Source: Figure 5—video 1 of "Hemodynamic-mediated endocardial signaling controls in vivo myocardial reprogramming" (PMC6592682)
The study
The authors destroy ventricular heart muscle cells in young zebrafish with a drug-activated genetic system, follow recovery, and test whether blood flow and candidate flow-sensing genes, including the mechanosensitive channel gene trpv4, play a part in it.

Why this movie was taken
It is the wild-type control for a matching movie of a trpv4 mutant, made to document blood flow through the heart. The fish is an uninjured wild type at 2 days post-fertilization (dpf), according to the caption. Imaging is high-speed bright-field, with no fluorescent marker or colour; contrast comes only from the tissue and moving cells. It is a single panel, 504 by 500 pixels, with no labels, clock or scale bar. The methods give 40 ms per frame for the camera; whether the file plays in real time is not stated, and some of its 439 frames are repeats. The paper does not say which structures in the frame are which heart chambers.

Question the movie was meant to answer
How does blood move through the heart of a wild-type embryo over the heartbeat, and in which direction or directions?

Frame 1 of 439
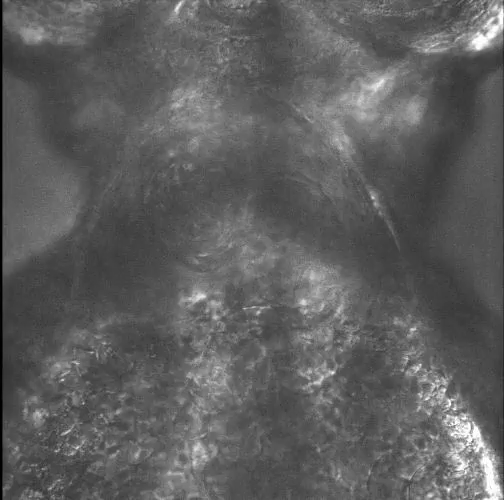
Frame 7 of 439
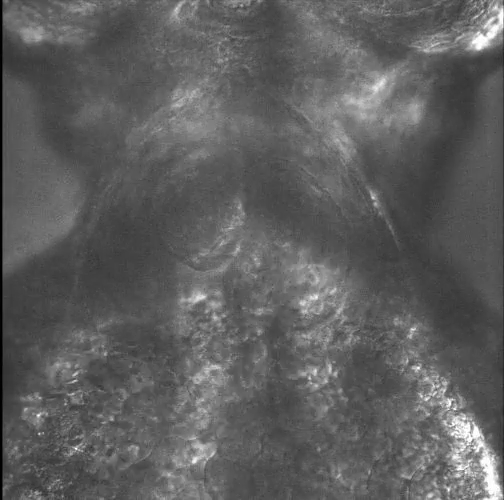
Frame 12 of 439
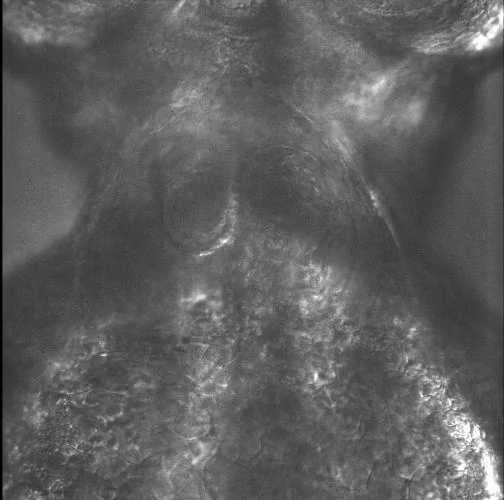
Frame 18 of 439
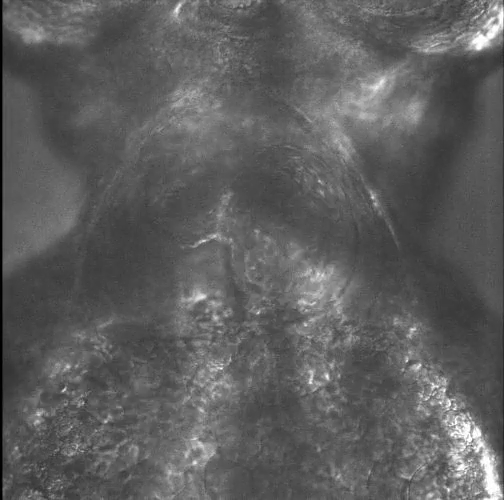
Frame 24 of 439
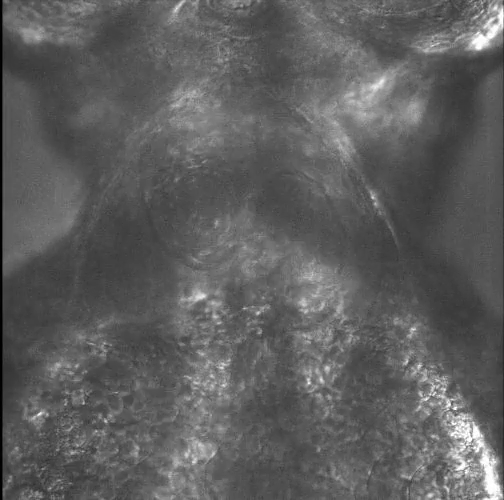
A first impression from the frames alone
Cells sliding yolkward along the ventricle's head-side wall could be blood returning from the outflow tract, not only blood arriving from the atrium. Seen: bright cells appear at the head-side wall as the outer wall springs back, then slide toward the yolk in several beats. The notes read this as atrial blood sweeping round the filling chamber. Known: the outflow tract lies toward the head, and mature valves are absent at this age. Inference: a relaxing ventricle could draw blood back through an unvalved outlet, and that blood would enter on this side and move this way. The first cells appear when the atrium has barely begun to shrink. The movie may therefore contain reverse flow at the outlet that was overlooked while looking for it at the canal. No cell is traced to either opening.

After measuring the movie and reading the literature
Ventricle blood cells drift with moving tissue
In one two-day-old zebrafish heart, blood cells near the head-side wall of the filling ventricle slide toward the yolk in all 18 measurable beats, but nearby tissue moves the same way at a similar speed, so the slide by itself does not show blood running back in from the outlet.

The test that would decide this comes first: no cell (0) was traced to either opening. The strip between the chambers is dark, and the fastest phases, about frames 17-20, defeat the camera. What follows concerns one wild-type fish.

The question is whether cells sliding yolkward along the ventricle's head-side wall could be blood returning from the outflow tract. The authors' response figure labels the left chamber as ventricle, open at the top, so the assumed anatomy is right.

After removing 58 repeated frames, the heart beats every 20.4 unique frames. The slide is real, in 18 of 18 beats, and its texture changes from beat to beat as blood cells should. It occupies only the later part of the quoted frames. Just earlier, pooled motion at the same place runs toward the midline and headward, opposite to entry through a head-side outlet. Beat by beat, that holds in 11 of 17; 4 of 17 move away from the midline.

During the slide, phase-locked tissue also moves yolkward at similar speed, within about 1-2 pixels per frame. An apparent excess of cells over tissue above the dome largely vanished when static overlying tissue was subtracted. The slide coincides with main atrial emptying, not its very start. The trpv4 mutant shows the same drift (1 of 1 independent movie), but not the headward step before it; the author-response movies are copies.

Several measurements count against a pure carrying explanation. At the head wall cells travel about 11 pixels while the dark band travels 6, although at the dome both travel 8. Tissue and cells disagree sideways at the dome. The mutant's top-medial cells outrun tissue slightly. A phase average may also include blood that repeats each beat.

The best reading, about 60%, is that blood delivered by the atrium is carried largely with the moving chamber, perhaps with some true sweeping flow. The motion is seen; its cause and the cells' origin are inferred. Return from the outlet is neither shown nor excluded.

The proposed mechanism is known. Labelled red cells show bidirectional outflow-tract flow from 56 hours, no longer reversing at 144 hours (PMC6779468). Only an earlier onset would be new, and this movie does not show it. The source paper calls this flow normal and, in the passages read, does not discuss the outlet. Main Figure 5 and its supplements were not opened.

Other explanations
1. True flow of atrial blood sweeping round the filling chamber (about 25%; can coexist with the first). For: timing matches atrial emptying; about 5 px of head-wall travel exceeds the dark band. Against: little yolkward excess over phase-locked structure.
2. Return through the outflow tract (about 10%). For: no mature valves; yolkward motion extends above the dome, 2-5 px/frame; the authors draw the ventricle open at the top; at (240,128), phase 0, cells moved (-4,+4) against tissue (-1,+1), with halves agreeing; 2 of 17 beats move yolkward and away from the midline before the slide; known at 56 hpf. Against: the (240,128) motion was not reproduced after jitter correction; tissue at (200-220,128) moves similarly; pooled prior motion is the opposite.
3. Noise, repeats or jitter (about 3%). Against: halves agree, 18 of 18 beats, jitter regression changes little.
4. Reversed playback (about 2%). Against: venous blood enters the atrium headward and slow filling precedes fast emptying.

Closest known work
PMC6779468 (Duchemin et al. 2019; opened at passages; its figures not seen): gata1-labelled red cells in the zebrafish outflow tract; flow is bidirectional from 56 hpf, and reversing flow is no longer seen at 144 hpf when valve leaflets function. Same: the proposed phenomenon. Differs: slightly older fish, labelled cells, imaged in the tract itself. Left as new: only the possibility at 2 dpf, which this movie does not show.
PMC2773122 (Vermot et al. 2009; opened at passages): reversing flow before valves, at the atrioventricular canal.
PMC3751826 (Lee et al. 2013; opened at passages): simulation checked by PIV; canal regurgitation diminishes by 40-50 hpf; reversed flow at model outlets is handled numerically.
PMC6463151 and PMC3790852: search results only, not opened.

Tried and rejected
PIV with a 30 px range at phases 13-17 gave inconsistent vectors at the search limit. An excess of 3-4 px/frame over tissue above the dome looked like backflow, but largely disappeared in the yolkward component once static tissue was subtracted; there the tissue fit at (128,220), phase 19, is poor (c 0.65, bootstrap dy -6 to 7). Windows in the dark strip between the chambers gave no usable correlation. The first mutant tissue estimate was dominated by static overlay; the corrected one matches cells at the head side (4-5 px/frame) but leaves cells about 1-2 px/frame faster at the top-medial site. My earlier comparison of total wall and cell travel used unequal phase intervals; matched intervals agree at the dome (8 and 8 px) but not at the head wall (6 and about 11 px), so I lowered the main probability from 75% to 60%.

